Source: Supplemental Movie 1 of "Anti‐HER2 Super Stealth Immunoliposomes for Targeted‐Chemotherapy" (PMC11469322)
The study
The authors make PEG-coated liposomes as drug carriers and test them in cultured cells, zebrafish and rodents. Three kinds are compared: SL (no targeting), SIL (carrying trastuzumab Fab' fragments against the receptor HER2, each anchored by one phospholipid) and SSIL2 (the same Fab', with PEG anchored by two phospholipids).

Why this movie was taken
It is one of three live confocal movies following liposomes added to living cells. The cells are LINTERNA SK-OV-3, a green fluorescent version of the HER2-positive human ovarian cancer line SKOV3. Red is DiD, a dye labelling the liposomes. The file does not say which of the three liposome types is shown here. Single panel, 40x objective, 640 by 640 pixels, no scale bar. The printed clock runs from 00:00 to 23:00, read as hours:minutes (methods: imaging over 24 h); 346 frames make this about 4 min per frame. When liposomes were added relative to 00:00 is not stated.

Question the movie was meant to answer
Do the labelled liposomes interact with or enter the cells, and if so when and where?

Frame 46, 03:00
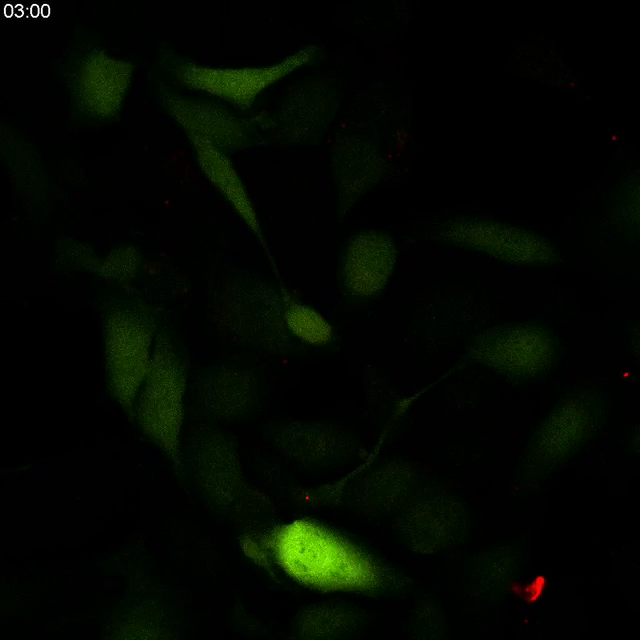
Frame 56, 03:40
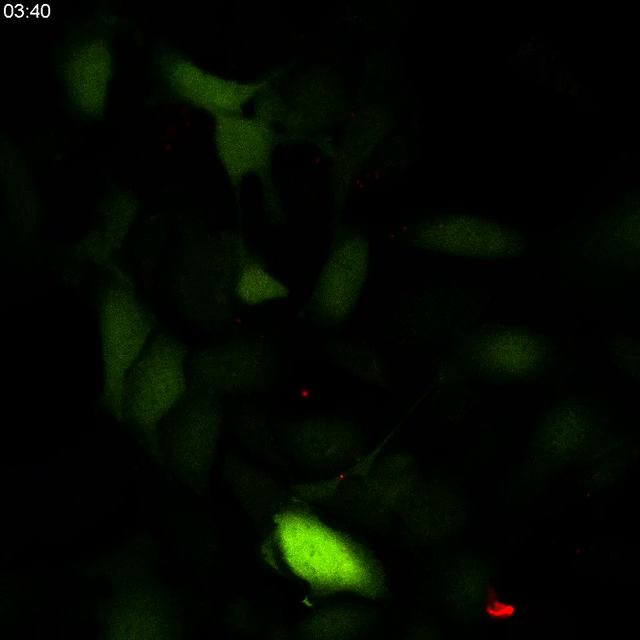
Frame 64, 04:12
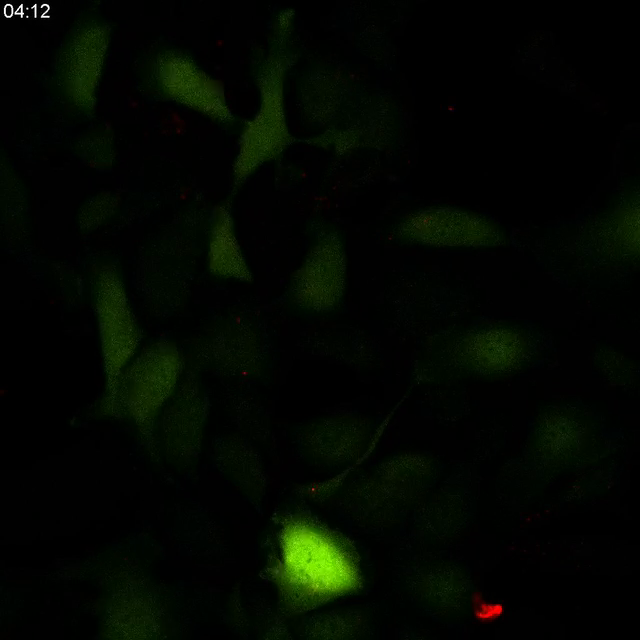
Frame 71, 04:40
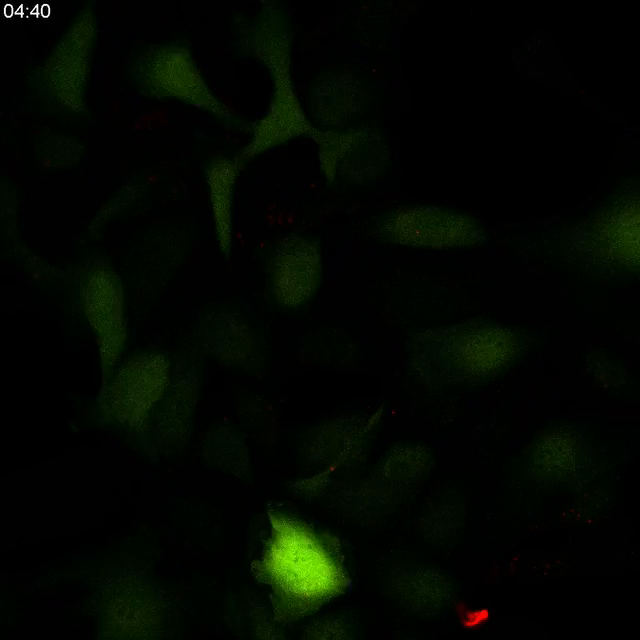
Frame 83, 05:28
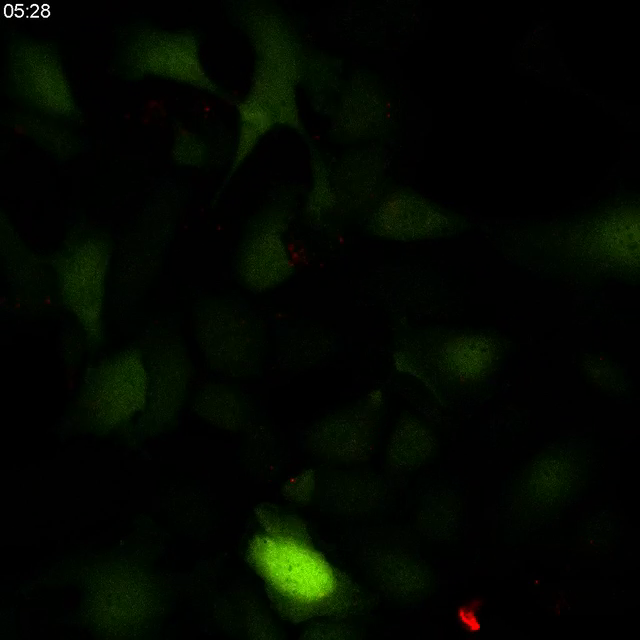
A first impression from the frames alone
A migrating cancer cell leaves behind the end of its process, with liposome label attached. The frames show the process losing its visible link to its cell (04:24-04:28), then parting in the middle (about 05:04). Its two halves draw apart, and a DiD speck stays with the distal piece. Recoil from both sides of the gap suggests severing rather than loss of focus (inference). Cells are known to shed trailing cytoplasm when rear adhesion outlasts contraction. Shedding a piece that carries nanoparticle label is not considered in the background, and would remove bound carrier from the cell that captured it.

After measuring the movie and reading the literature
Cancer cell's arm snaps; the piece persists
In one ovarian cancer cell a thin arm appeared to break, and its far end, carrying one speck of liposome dye for under four more hours, rounded up and stayed a separate small body to the end of the film 18 hours later.

What could not be tested comes first: there is one optical plane, no membrane or nuclear marker and no liposome-free control. A hidden tether, a missing nucleus and any effect of liposomes are therefore inferred or unknown. Everything below on Movie 1 is one process.

The apparent breakage is there. Until about 04:20 the neighbour's process is one strand from its body to a flattened pad beside the brightest cell. It thins first next to the body, where ridge signal falls to background by frame 70. It then parts in the middle, near frames 72-78, and the two pieces withdraw in opposite directions. The bins are noisy, so the timing is approximate. Drift and splicing do not explain it. Another thin process in the same field is drawn back unbroken, so 1 of 2 inspected broke.

The first reader stopped too early. The distal piece can be followed for the remaining 18 hours. It rounds, settles between two dim cells, shifts 167 pixels, perhaps carried by them, and shrinks to about a quarter of its area while its green concentrates. Total green fluctuates but is not lost overall. A sealed fragment without a nucleus is the best inference; late compaction may mean degeneration. The middle piece is lost at frame 90.

One DiD speck stays with the distal piece, clear to about frame 118, then intermittent to about 08:52. Between those sightings the numerical test falls near zero. Later yellow is mainly green bleed-through, though red-to-green remains somewhat high. Label on a shed fragment is thus shown once; a meaningful loss of carrier is not.

The stated cause is not supported in this case. By eye, the body moved slightly towards the piece, and the pad had earlier advanced from a nearly still body. An over-extended process fits better than a tail left by migration, but tension was not measured.

Movie 2 holds one probable second case: a tip bulb loses its thread, later sits alone for about 7.5 hours, and is drawn into a liposome-bearing cell within about six frames. Uptake, fusion and re-adhesion cannot be told apart. Movie 3 gave no clear case in a partial look.

The paper uses the videos only to compare liposome binding; passages, keyword search of the supplement and Figure 3 show nothing on fragments. Large nucleus-free bodies shed by cancer cells are known. What remains new is one snapped process carrying one liposome speck: a single instance of a known kind, of moderate interest.

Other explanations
(a) Loss of focus or a hidden tether: for, single plane, dim necks, no membrane dye; against, two-sided withdrawal and about 18 h of independent existence. 0.1. (b) Pad came from the upper-left cell, which touches it in frames 18-30: for, visual merging in frames 18-24; against, the right-hand process already ends there in frames 14-16 and keeps the pad when the left one withdraws at frame 31. 0.1 for the source; exchange of material not excluded. (c) Small whole cell or apoptotic body: for, late compaction and brightness, no nuclear marker; against, visible earlier continuity with the process, parent body persists. Later degeneration of the fragment remains possible. 0.05 as the origin. (d) Migrasome: against, a broad pad first, not a bead growing on a fibre (inference). 0.05. (e) Speck drifting by: against, it follows the piece from frame 80 to 118; weaker after, with gaps; a second speck at the middle piece does leave. 0.1. (f) Liposomes cause the break: untested, no untreated control.

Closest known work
Nearest opened: PMC12540046 (commentary on blebbisomes): nucleus-free bodies averaging about 10 um, shed by cancer and normal cells, motile, active up to 72 h, able to internalise vesicles. Same: large detached cytoplasmic body that persists. Differs: arises by bleb scission; no snapped process, no synthetic carrier. Left as new: one snapped process whose fragment carries one liposome speck. Abstracts only: PMC11473597 and PMC9786993 (migrasomes; formed on retraction fibres), PMC6863396 (rear retraction; not shedding), PMC12341899 (enucleated cells move; unicellular organisms). Recalled, not found: cytoplasts shed by metastatic cells in lung and eaten by myeloid cells; retractosomes are only named in the reference list of a check. The search was brief (7 queries).

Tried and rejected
Drift and splice explanations for frames 60-139. Late yellow as DiD: mostly green bleed-through, no red punctum after about frame 134; the raised R/G may be dispersed DiD, autofluorescence or altered GFP and is open. A second severing at the upper-left cell's tip, frames 46-86: the tip stays joined and is drawn back, so 1 of 2 thin processes inspected in Movie 1 broke. Middle piece: lost at frame 90 beside the parent's edge; reabsorption, uptake and defocus not separable, so only 1 of 2 pieces has a known fate. Movie 2 tracking from about frame 168 jumped to another cell and was discarded. Literature searches 29, 35, 37 and most of 39 were off-target.

